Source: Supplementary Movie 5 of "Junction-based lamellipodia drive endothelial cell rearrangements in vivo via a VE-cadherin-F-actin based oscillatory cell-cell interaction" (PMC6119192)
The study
The authors film endothelial cells in living, anaesthetised zebrafish embryos while the dorsal longitudinal anastomotic vessel (DLAV) forms. Here sprouts from neighbouring segments meet, join and rearrange. The authors ask how cell-cell junctions and the actin cytoskeleton behave while the cells change position and shape.

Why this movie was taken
It compares two junction components in the same cells, in an untreated embryo at about 32 h post fertilization. Red is mRuby2-UCHD, a reporter of F-actin, expressed in endothelial cells (fli:Gal4ff driver). Green is VE-cadherin fused to Venus, reporting the junctional adhesion protein; yellow is where the two signals overlap. Single merged panel showing a junction of the DLAV, by confocal microscopy; the methods say maximum projections of stacks were used. One stack every 30 s; 50 frames; printed clock 00:00 to 24:30 (min:s). A scale bar is drawn but its length is not stated for this movie.

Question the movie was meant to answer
How are F-actin and VE-cadherin distributed relative to each other at an endothelial junction, and does this change over time?

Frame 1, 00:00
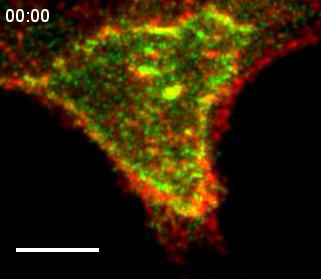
Where sprouts from neighbouring segments meet to build the DLAV, endothelial cells join through a ring of contact that must lengthen as the cells slide over one another, yet never let go. VE-cadherin molecules on the two cells bind each other across that contact and link through catenins to F-actin, which can brace the junction, pull on it or, by polymerising, push membrane outward. Filming VE-cadherin-Venus and the UCHD actin reporter together asks whether actin stays in register with adhesion or moves ahead of it, as it would if protrusion came first and new adhesion followed.

At the start, the junction forms an irregular, roughly triangular loop where the vessel narrows into a stalk, probably the top of a segmental sprout. VE-cadherin and F-actin overlap along much of this loop, but not uniformly: at its narrow end F-actin forms a thick band on the outer side of the VE-cadherin, and fainter, finger-like actin extends further down the stalk with little cadherin. An actin-rich strip also follows one free flank outside the junction, perhaps cell cortex. In zebrafish anastomosis such rings surround apical membrane, from which VE-cadherin normally clears to the ring (PMC8380458). Bright cadherin clusters inside the loop, some with actin, could be protein not yet cleared, small contacts or internalised material; the projection cannot separate these. One frame cannot show whether the outer actin is advancing.

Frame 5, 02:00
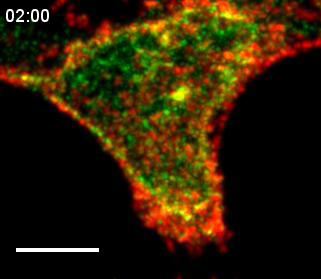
F-actin is building up on the outer side of the junction's narrow end, while VE-cadherin lags behind it. At 00:00 only faint actin fingers lay beyond the cadherin band; over two minutes actin in this zone roughly doubles, filling it step by step into a broad, dense apron down the stalk, with short spikes at its front. Its furthest reach does not increase, so actin is densifying within membrane already extended there. This would fit branched polymerisation in a lamellipodium-like protrusion, though contractile actin is not excluded. Actin over the field as a whole does not rise, so the gain is local, although the image also sharpens and a small change of focus may contribute.

The cadherin band becomes patchier and flattens across the stalk as its lagging side moves slightly stalkward, but its tip barely advances; only faint, scattered cadherin lies in the apron beyond it. Actin and adhesion have therefore come further out of register here, while they still largely overlap along the free flank opposite the actin-only strip. Of the two brightest inner cadherin clusters, one disperses and the other persists, suggesting differing stability.

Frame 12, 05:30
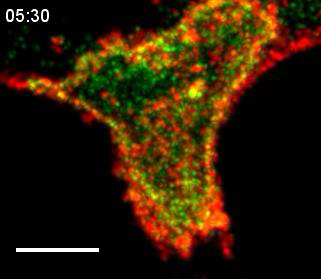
VE-cadherin is now entering the actin apron at the narrow end, so part of the earlier lag is closing. At 02:30 a thin second line of cadherin lies along the actin rim while the old band stays behind it, the two bracketing the apron. The outer line soon breaks up, and by 05:30 the band has also become scattered cadherin reaching further down the stalk, with actin still dominating the rim. The apron is widest and densest at about 04:00, while short spikes extend and withdraw. In cultured endothelium, lamellipodia that overlap a neighbour lay down VE-cadherin plaques that later cluster into the junction (PMC5738342), which would fit this order; cadherin flow, or overlap of layers in the projection, could too.

Actin also separates from the junction along the flank where they had overlapped: from about 04:00 an actin-rich strip lies outside the cadherin line, then largely disappears or rejoins it by 05:30. On the opposite flank, a side spike persists for about two minutes before withdrawing. At the DLAV end, the ring reshapes into a rounded lobe where actin and cadherin mostly coincide. At the corner opposite this lobe, cadherin withdraws along a thin tail that keeps its actin, so here actin outlasts adhesion. The inner cadherin cluster persists, arguing against a brief trafficking event.

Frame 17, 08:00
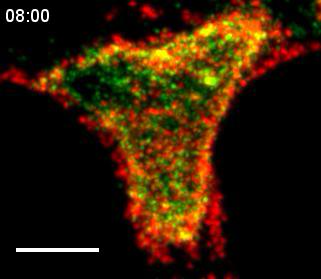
The junction's narrow end is consolidating rather than advancing: the actin front ends about where it was at 05:30, with spikes still turning over, while VE-cadherin edges closer to it. By 07:30-08:00 cadherin and actin overlap in a patchy band just behind the rim. This fits adhesion building within membrane already protruded, though compaction or cadherin flow remain possible.

Actin uncouples from the junction again along the sides. From about 06:30 an actin-rich strip lies outside the cadherin line on the flank where one had faded, so this separation recurs; by 08:00 it is more broken. On the opposite flank, a corner spike gives way to a long cadherin-poor actin strip beside the stalk, probably a new protrusion or cortex peeling outward.

At the DLAV end, the rounded lobe narrows as overlapping actin and cadherin become denser, perhaps by contraction. The inner cadherin cluster still persists, shifting toward the flank with apparently less actin.

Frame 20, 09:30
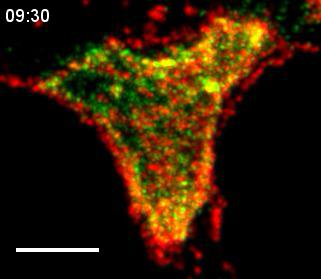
The stalk end of the junction is consolidating sideways rather than advancing: VE-cadherin and F-actin now fill a narrower, denser wedge of overlap, with an actin-rich rim and spikes still just ahead. Neither the actin front nor the cadherin front has moved much since 08:00, so the narrowing probably reflects contraction or withdrawal of the apron's sides, though a change in projected shape could contribute.

The actin strip beside the stalk changes within half a minute. It links to the tip at 08:30, outlining a cadherin-poor gap, then thins to a detached fragment by 09:30, as a withdrawing protrusion or a cell edge losing F-actin would; no lasting adhesion appears along it. Protrusion here therefore need not yield new junction.

At the DLAV edge, the cadherin line bows inward as a faint actin strip separates outside it by 09:00-09:30. This could be cortex or another cell's edge. A similar gap sharpens on the adjoining flank, while the opposite stalk flank regains a smooth actin line close to cadherin. The inner cluster persists, now near the flank junction, with variable actin overlap.

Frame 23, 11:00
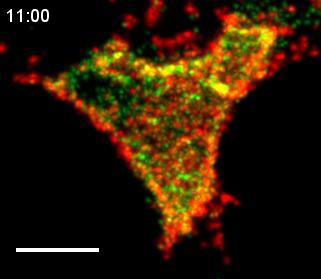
The stalk end of the junction keeps narrowing, now with slight withdrawal: the flank away from the side protrusion moves inward, and the broad actin rim shrinks to a slender actin spike by 11:00. VE-cadherin and F-actin still overlap up to the spike's base, so the adhesion stays coupled to actin while protrusion declines here. Contraction or loss of branched actin would fit, though a tilt of the vessel could contribute.

Beside the stalk, actin reaches the flank's corner again at 10:00, then becomes beaded, so this site protrudes repeatedly, or a persistent cell edge keeps changing its actin content. It still acquires no lasting cadherin. At the corner opposite the lobe, VE-cadherin has withdrawn further toward the ring, leaving an actin spike along the path it occupied in the first minutes.

On the flank near the DLAV, the separate outer actin strip largely disappears, and actin again borders the cadherin. The inner cadherin cluster becomes a short, actin-overlapping bar at the lobe's base, perhaps a compacting contact. Along the DLAV edge, actin still lies outside the cadherin line, so uncoupling remains local.

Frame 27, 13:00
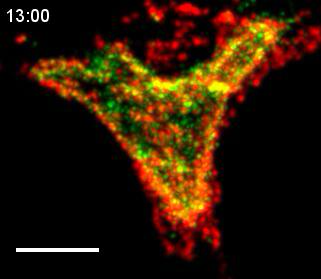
The junction is extending again at its corner opposite the DLAV lobe, where actin precedes the returning adhesion. At 11:00 an actin spike reached beyond this corner with little VE-cadherin; by 12:30-13:00 cadherin, bordered by actin, extends along much of that path as a narrow point. Cadherin had lain along part of this path before withdrawing from it between 02:00 and 11:00, so the advance regains lost ground rather than opening new territory. The inner cluster stays almost still, so drift of the vessel is an unlikely cause. New contact under actin-rich membrane would fit, as would junction being pulled outward.

At the stalk end, protrusion restarts. The spike gives way from 12:30 to a broad, lacy actin apron that reaches about as far, while cadherin draws back, by about as much as the opposite corner gains, into a dense band with actin. The decline at 11:00 was therefore a pause, and actin and adhesion are out of register again.

The DLAV edge bows further inward into a smooth arc of overlap and the lobe narrows, probably under tension. Outside the lobe's stalkward flank, a separate actin strip reappears.

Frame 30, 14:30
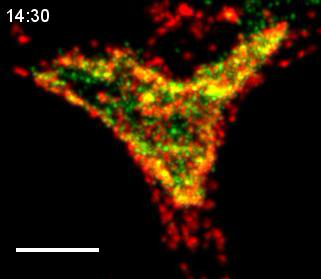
The junction's stalk end is now withdrawing while actin-rich membrane probably stays extended beyond it, so actin and adhesion are further out of register. The overlapping VE-cadherin and F-actin hold position until 13:30, then compact into a dense, blunt plug by 14:00 and draw back further by 14:30. The older cadherin-actin bar at the lobe's base barely moves, arguing against whole-vessel drift. Actomyosin contraction pulling on the junction would fit, though no myosin is shown.

Meanwhile the apron thins into actin strands along both stalk sides by 14:00, then into beaded fragments that still reach at least as far as before. Branched actin may be disassembling, leaving bundles or cortex; little cadherin follows.

At the DLAV end, a continuous actin strand outside the lobe at 13:30 soon breaks up, while the lobe tapers to an overlapping point. The opposite corner's gain in cadherin largely holds. A second inner cadherin-actin cluster appears by 13:30 and persists, perhaps a small contact or internalised material.

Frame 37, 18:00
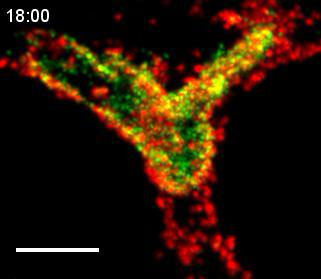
The junction is being drawn into a three-armed shape while actin keeps protruding from its ends, so the two behaviours run side by side. The DLAV edge folds from an arc into a sharp V by 17:00, and the arms on both sides straighten and narrow. The bar at the lobe's base hardly moves, so this is reshaping, probably under tension, not drift. By 16:00 the second inner cluster is no longer distinct as the edge reaches it; it may have merged into the junction, favouring a contact over internalised material.

At the stalk end, VE-cadherin withdraws slowly and its plug rounds out. Beyond it, actin re-forms a looped, then dense apron with a long spike by 17:00-17:30, then breaks into strands by 18:00. Cadherin does not follow, so repeated protrusion here yields no lasting junction in this period.

The corner opposite the lobe opens into two cadherin-actin lines and, after 16:00, extends modestly behind actin-rich tips. The strip flanking the lobe densifies by 16:00, then fragments.

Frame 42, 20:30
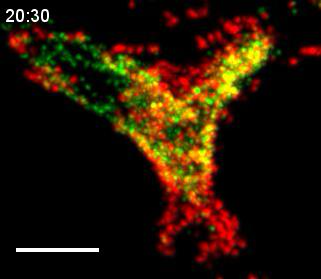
The stalk end of the junction stops withdrawing and narrows back into its actin apron. Its rounded VE-cadherin plug tapers from 19:00, and by 20:00-20:30 the tip reaches slightly further down the stalk than at 18:00. The actin strands beyond it link into a loop at 19:30, then shorten into a denser fork holding only isolated cadherin. Some adhesion may finally be following actin here, though junction being drawn stalkward would look similar.

Actin also protrudes into the V on the DLAV side. A strand bridges its mouth at 19:00, and actin then fills the space as a web with little cadherin, suggesting that this edge can protrude despite its inward folding.

The corner opposite the lobe gains little cadherin reach, but opens between two actin-rich tips. Actin then drops out behind them while cadherin persists: a gap opens in the stalkward line at 20:00, and by 20:30 the DLAV-side line has lost much of its actin too. Adhesion can therefore outlast detectable F-actin, perhaps through local actin disassembly or stretching; focus could contribute. The lobe instead becomes shorter and thicker, with dense overlap, consistent with compaction.

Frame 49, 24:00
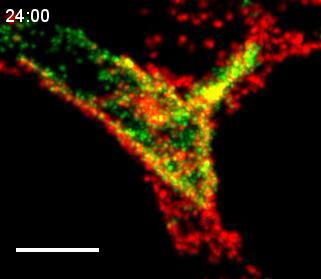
The junction is being pulled into straight, narrow arms while actin-rich membrane stays out beyond them. At the stalk end, the overlapping VE-cadherin and F-actin blunt by 21:30, then sharpen by 22:00 into a point on the lobe side. The flank running to the opposite corner straightens with them, leaving an actin web down the stalk outside its taut line. That web re-forms repeatedly, but the cadherin tip gains little net length, so the earlier hint of adhesion following actin here has not developed much. Tension along the flank would fit.

The opposite corner lengthens, mostly after 22:00. Its two lines now differ: the stalkward one regains actin by 21:00, so its gap was brief, and carries continuous actin outside cadherin by 24:00. The DLAV-side line stays largely cadherin alone, apart from actin beads at 22:00 and 23:00. Loss of F-actin in one line while its neighbour is well labelled makes a general focus change less likely, though a local one remains possible.

The lobe thins to a slender bar and its tip retracts slightly, while from 23:00 actin spreads around and beyond it, perhaps protrusion or a neighbouring cell's actin. The DLAV-side web condenses against a sharpening V without obvious new adhesion.

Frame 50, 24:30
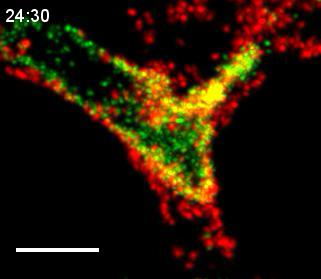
The stalk-end protrusion is losing its actin web while the junction holds: within 30 s the F-actin beyond the VE-cadherin tip separates into a side strand, a short cluster under the tip and a thin strand down the lobe-side edge, with almost no cadherin. Debranching or severing of actin could do this, as could a focus shift. The tip blunts slightly and the flank beside it, taut at 24:00, bends outward with more actin along its outer side, suggesting that tension there eased or actin was newly assembled. Beneath the V, cadherin and actin now form a more continuous overlapping band to the lobe's base, possibly compacting contact; one frame cannot show whether it lasts.

Across the movie, actin and cadherin share the junction line, but actin also repeatedly extends beyond its ends. The area bounded by cadherin shrank by nearly half by 18:00, then changed little. At the corner opposite the lobe cadherin withdrew, then returned along actin; at the stalk end its early gain was lost under persistent actin. Protrusion alone therefore does not ensure stable adhesion.

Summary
Endothelial cells building the DLAV stay attached through VE-cadherin, which couples via catenins to F-actin, while actin can also push membrane outward or, with myosin, pull on the junction. Here a roughly triangular ring (00:00) became three-armed, and the area bounded by VE-cadherin fell by nearly half by 18:00, then changed little. At the stalk end, actin filled an apron beyond VE-cadherin by 02:00, and cadherin moved into it from 02:30, at first as a second line along the actin rim. That gain was lost: the adhesion withdrew from about 11:00 to 18:00, recovering only slightly by 24:30, while actin beyond it repeatedly assembled and broke up. At the corner opposite the lobe, cadherin first withdrew along an actin-rich tail (02:00-11:00), returned partway by 13:00, held, then lengthened again after 22:00. The DLAV edge folded from nearly straight to an arc (13:00) and then a V (17:00-18:00), while the lobe narrowed into a dense bar. Tension probably drove this reshaping, but neither force nor myosin was imaged.

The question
F-actin and VE-cadherin overlap along much of the junction line, but actin also occupies protrusions beyond its ends and strips outside its flanks, where cadherin is sparse. The relationship changes within minutes: actin leads at 02:00, cadherin partly catches up between 02:30 and 08:00, and the two separate again at 14:00-18:00. The movie answers clearly that distribution is dynamic, with 08:00 and 18:00 showing the contrast. It answers only partly whether actin protrusion precedes new adhesion. The outer cadherin line at 02:30 supports that order and resembles the plaques laid down under lamellipodia in cultured endothelium (PMC5738342), but it was brief. The advance at the opposite corner at 11:00-13:00 regained ground cadherin had left. One projected junction cannot separate new adhesion from cadherin flow or pulling.

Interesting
First, the two ends differ: actin lies ahead of cadherin at both, yet after 11:00 the corner opposite the lobe recovers length while the stalk end loses it. Contact with a partner membrane or opposing tension may decide this. I am confident of the difference, not the cause; membrane labelling of single cells and local laser cuts could test it.

Second, a cadherin-actin cluster drifts across the ring to the lobe's base by about 11:00, forms a bar there, and from about 19:00 the dense overlap spreads into a bright streak along the lobe. It could be a tension-bearing anchor, compacted contact, or cadherin clearing from apical membrane to the ring, as in other anastomoses (PMC8380458). That dense overlap stays at this place is fairly certain; that it is one structure throughout is less so, and its function is speculative. Photobleaching, a myosin reporter and ablation could distinguish these.

Third, in the lengthening arm, cadherin outlasts F-actin: for about a minute from 20:00 in the stalkward line, and from 20:30 to 24:30, with partial returns, in the DLAV-side line. Actin may disassemble or thin there after adhesion forms. I am moderately sure, since local focus and reporter sensitivity matter; single-plane imaging with a second actin probe and α-catenin would help.

